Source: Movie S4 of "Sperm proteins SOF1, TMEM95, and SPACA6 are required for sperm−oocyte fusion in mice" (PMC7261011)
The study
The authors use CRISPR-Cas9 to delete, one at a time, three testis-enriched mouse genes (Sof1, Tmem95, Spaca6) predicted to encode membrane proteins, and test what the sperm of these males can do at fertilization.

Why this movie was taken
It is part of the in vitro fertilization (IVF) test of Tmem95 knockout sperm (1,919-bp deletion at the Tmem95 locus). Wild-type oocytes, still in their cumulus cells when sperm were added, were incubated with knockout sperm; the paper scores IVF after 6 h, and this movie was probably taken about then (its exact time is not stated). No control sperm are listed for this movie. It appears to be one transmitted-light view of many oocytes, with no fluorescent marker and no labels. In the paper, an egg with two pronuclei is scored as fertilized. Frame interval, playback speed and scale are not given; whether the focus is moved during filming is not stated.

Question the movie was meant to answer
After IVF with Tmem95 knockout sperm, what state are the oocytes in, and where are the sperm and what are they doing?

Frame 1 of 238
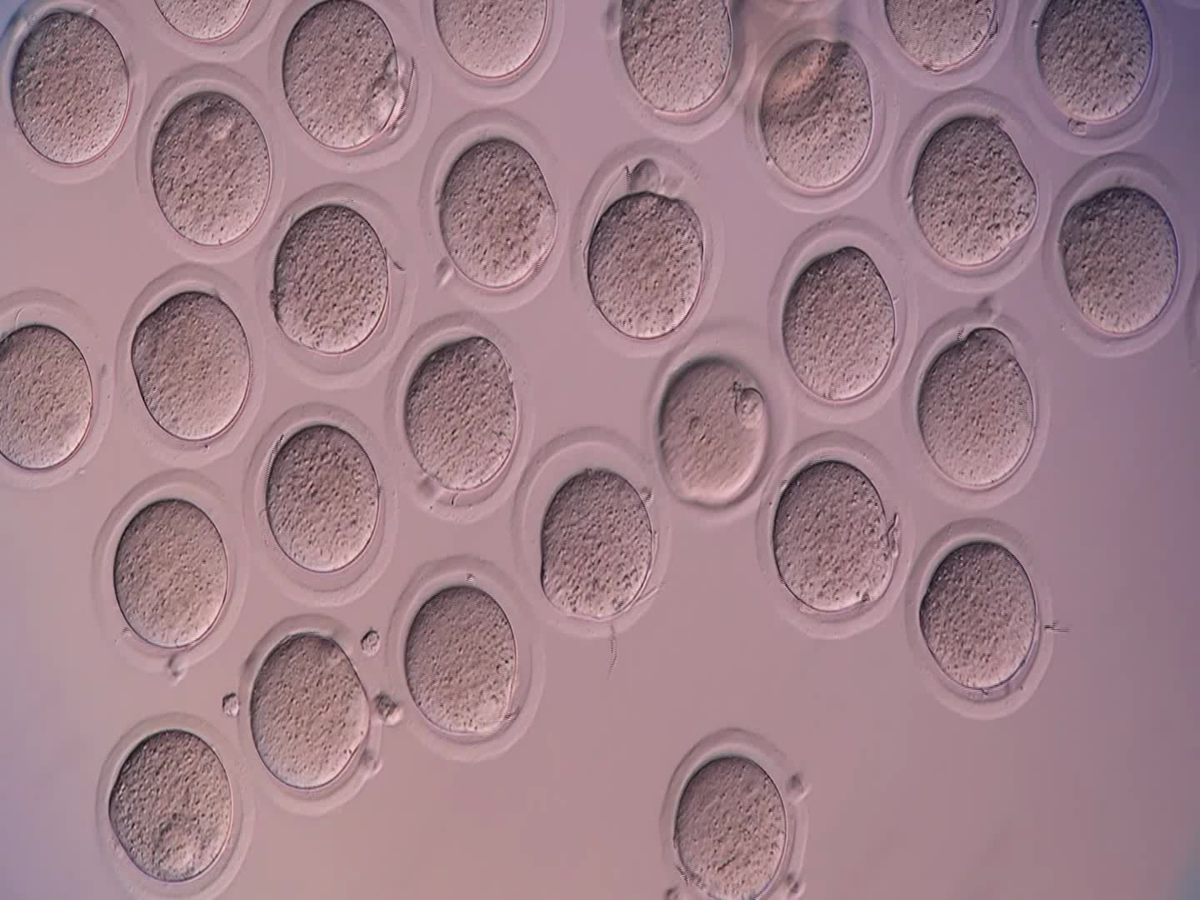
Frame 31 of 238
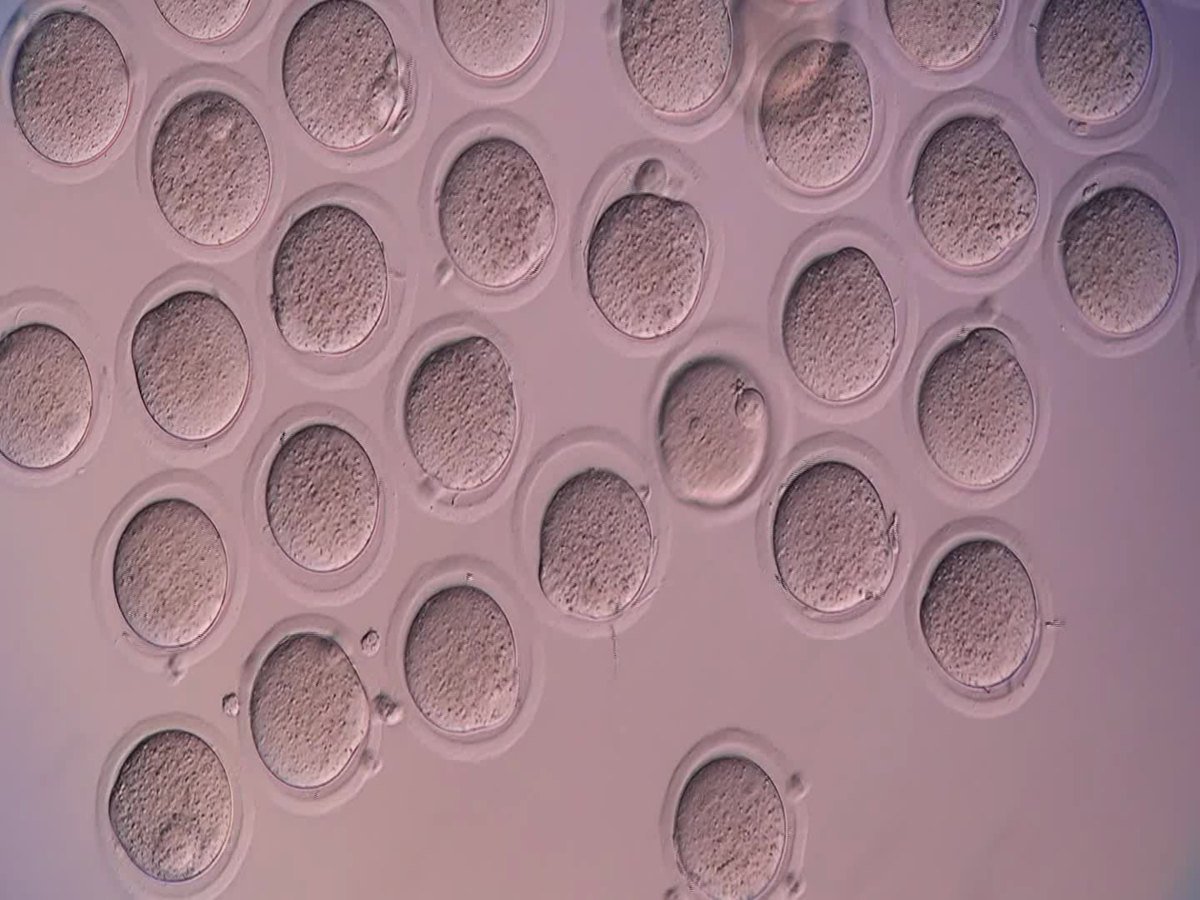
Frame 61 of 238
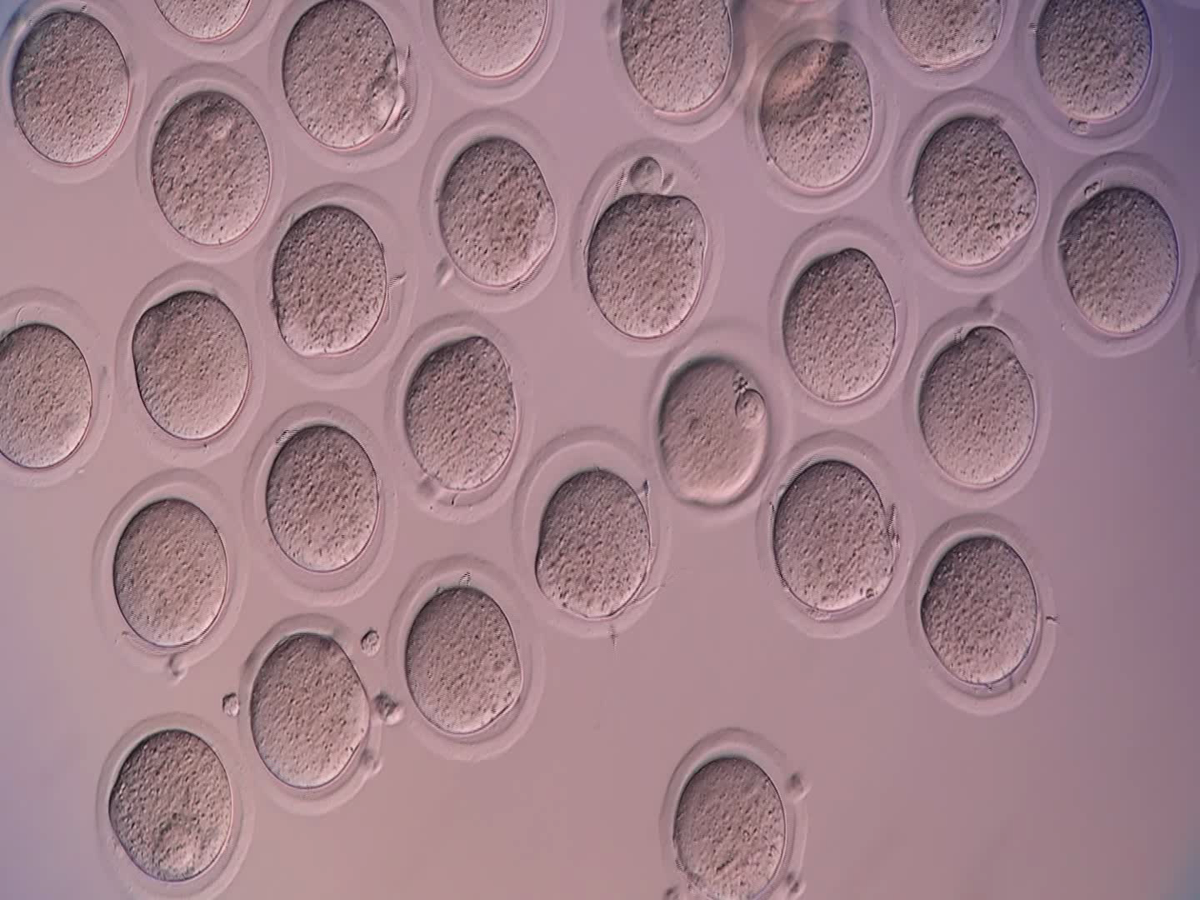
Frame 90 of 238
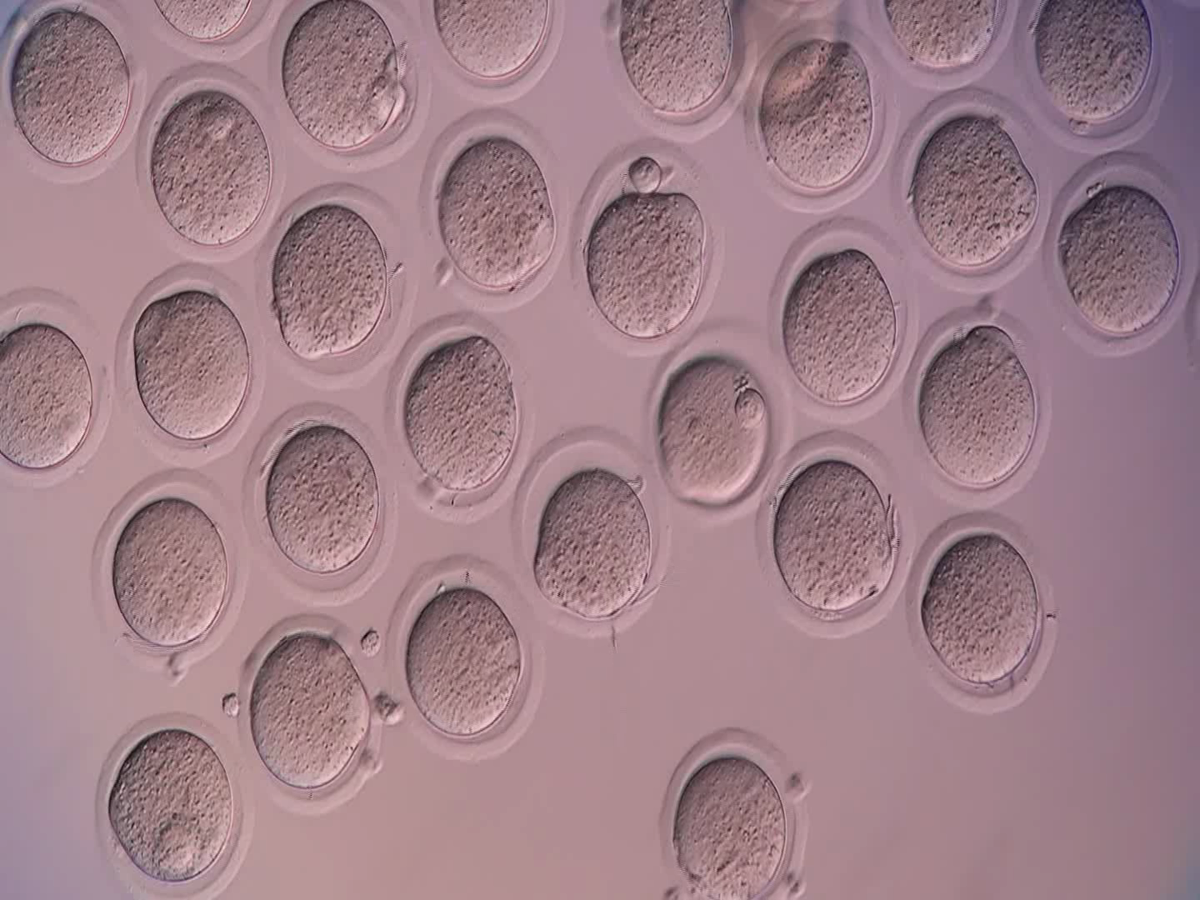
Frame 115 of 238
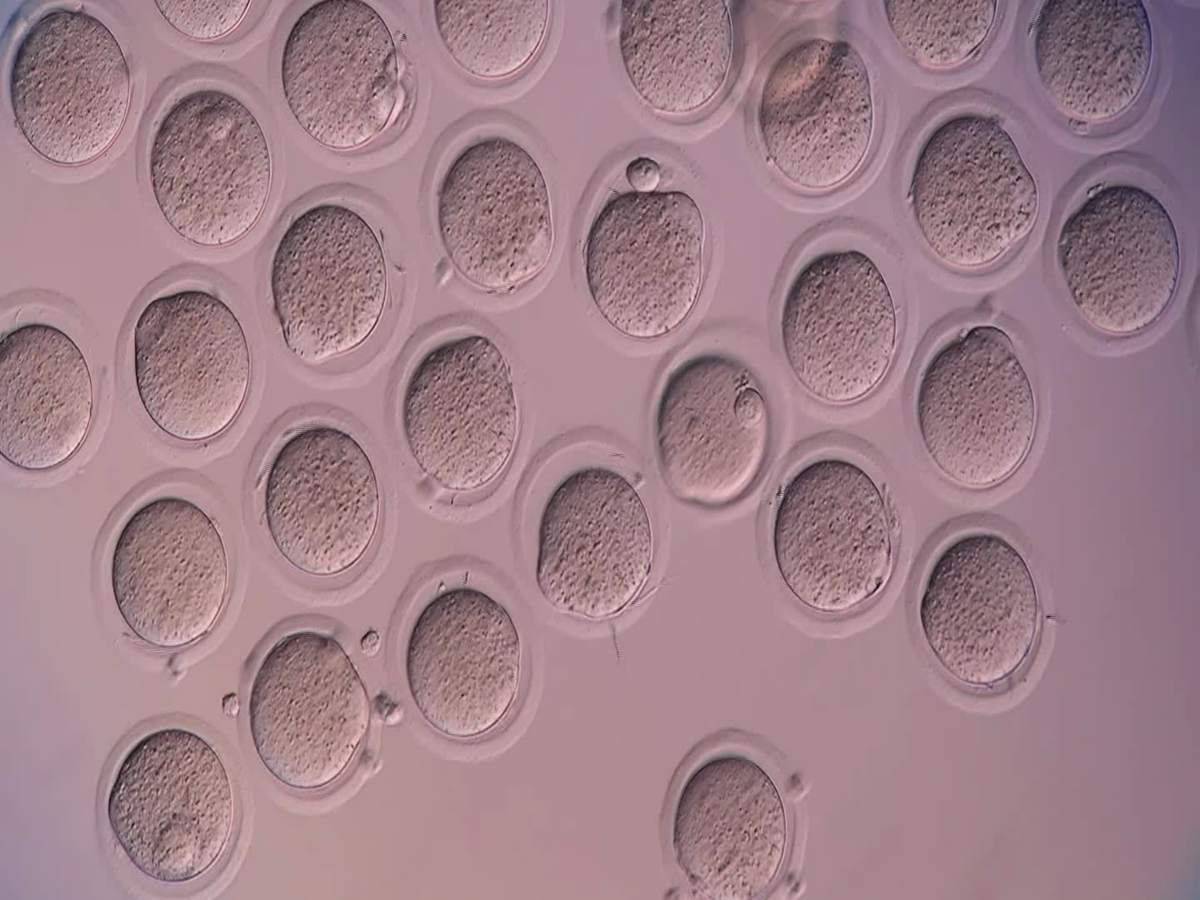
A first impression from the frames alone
Unactivated eggs are turned inside stationary zonae, apparently by knockout sperm in the perivitelline space. Seen: the notes followed 22 eggs, and 12 of them turn by 7 degrees or more while their zonae and several neighbours stay still. Neighbours turn in opposite directions, and one egg makes almost half a turn. This excludes stage drift, flow or focus change as the common cause. Known: sperm beating on the zona can spin an egg together with its coat. Here only the cell turns, so the force probably acts beneath the zona. Inference: turning within the coat could be a label-free sign of live, unfused sperm that have crossed the zona, and so could separate a membrane-step block from a zona block. There is no control in this movie, so the link to the genotype is untested.

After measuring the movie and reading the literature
Trapped sperm may turn eggs inside their coats
After mixing with mutant mouse sperm that cross the egg's outer coat but cannot fuse, 12 of 23 eggs in one movie turned inside coats that mostly stayed still, probably pushed by the trapped sperm, although no one stopped the sperm to prove it.

First, what is missing: no movie has wild-type sperm, zona-blocked sperm or immobilized sperm, so the cause is inferred and the genotype link untested.

When sperm lacking TMEM95 are mixed with mouse eggs, they cross the zona, do not fuse, and collect in the gap beneath it. The paper shows this with still images and a zero fertilization score. What I read of it does not mention that the eggs move.

They do. Tracking cell and coat separately, 12 of 23 eggs turn by 7° or more, one by 177°, while five neighbours turn 0.3° or less. The coats are still in 10 of the 12; E and F read about -5°, perhaps from objects crossing the measured band. A zona has little texture, so I imposed known turns on four coats and recovered them exactly; marks on four coats stay put. In four eggs tested the cell turns as a rigid ball, so this is not streaming.

Beating sperm are the best motor. Flicker in the gap correlates with turning (rho 0.63-0.75). By eye, beating slender objects lie in the gap of four turners (N, P, S, K), and K speeds up at about frame 150 as one appears. All six quiet eggs are still. But flicker is not sufficient: 5 of 11 non-turners have it, C strongly. Within eggs the coupling is weak (mean rho 0.17) and negative in 4 of 15. Among active eggs in the Spaca6 movie it does not separate turners from others. Pushes may cancel, which I could not test.

Similar motion occurs with Spaca6-null sperm in vitro (4 of 12 eggs) and in the first Sof1-null mating movie. The other two Sof1 movies are too unsteady to judge. So it is not special to TMEM95, and nothing shows it is special to fusion mutants: another group found sperm in this gap in 8% of eggs given wild-type sperm, against 50% for Spaca6-null. The proposed test separating a fusion block from a zona block is therefore unsupported.

Eggs turned by sperm are well known. A corresponding author of the source co-wrote the 'fertilization dance' paper: zona-bound sperm turn mouse eggs, and zona-free eggs turn too. Here 8 of 12 turn counter-clockwise on screen, too few to interpret. What is left as new is the cell turning alone inside a still coat. I did not find it in open papers, though older work was out of reach. I call it a new case of a known kind.

Deciding experiment: compare wild-type, fusion-null and zona-blocked sperm, count heads in each gap by z-stack, then stop the flagella and see whether turning stops.

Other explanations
1. Tails of sperm lodged in or outside the zona (classic fertilization dance). It turns the egg together with its coat; for: E and F have coat readings of about -5°, and tails project outside O and Q; against: coats still in 10 of 12. Sperm spanning the zona with heads on the cell are a variant of the best explanation. About 0.1 as main cause.
2. Motion made by the oocyte itself (cortical activity, shape change). For: flicker and turning dissociate in several eggs. Against: shells turn equally (4 of 4), and all quiet eggs are still. About 0.06.
3. Drift, focus, flow or compression. Against: still neighbours, still zonae, opposite senses. Below 0.01.
4. Zonae turn but look featureless. Against: landmarks on 4 coats and imposed-turn test on 4; E and F remain uncertain. About 0.02.
5. Passive settling after handling. Against: onsets midway (K, V, N) and reversals (O, G). About 0.01.

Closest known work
Nearest: PMC5335560 (opened; M. Ikawa, a corresponding author of the source, is a co-author): 'fertilization dance', mouse eggs turned by zona-bound sperm, 32 of 38 counter-clockwise, occasional reversals; cites zona-free hamster eggs turned by hamster and human sperm. Same: sperm beating turns eggs, with or without a coat. Left as new: only the cell turns, inside a still zona, hours after insemination, with fusion-defective sperm under the coat.
PMC12894720 (passages): live sperm in the perivitelline space of mouse eggs, with head movements on the oolemma; egg rotation not found in passages searched; eggs held by pipette.
PMC7093486 (passages): Spaca6-null sperm 'swimming in the PVS', with videos I could not view; turning not mentioned in passages found.
PMC7295574 (passages): Tmem95-null sperm in the perivitelline space, fixed z-stack.
PMC9040664 (passages): rotation of eggs by sperm inserted in the zona.

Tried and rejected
Hidden zona co-rotation: rejected for the eggs tested, open for E and F. Streaming: rejected by shell agreement in 4 eggs. Drift or keyframes: rejected. Flicker as a sufficient predictor: came out against (5 of 11 non-turners exceed the quiet limit; no separation among active eggs in S5). Beat frequency from jitter: power lies near the frame-rate limit in some eggs, may be aliased, none claimed. S3 egg b -6°: dropped, its zona reads -5.4°. Some S2/S3 fits missed the egg. Eight searches found no account of a cell turning in a still zona, but older subscription papers on living rat, hamster and mouse eggs were out of reach and may describe it.

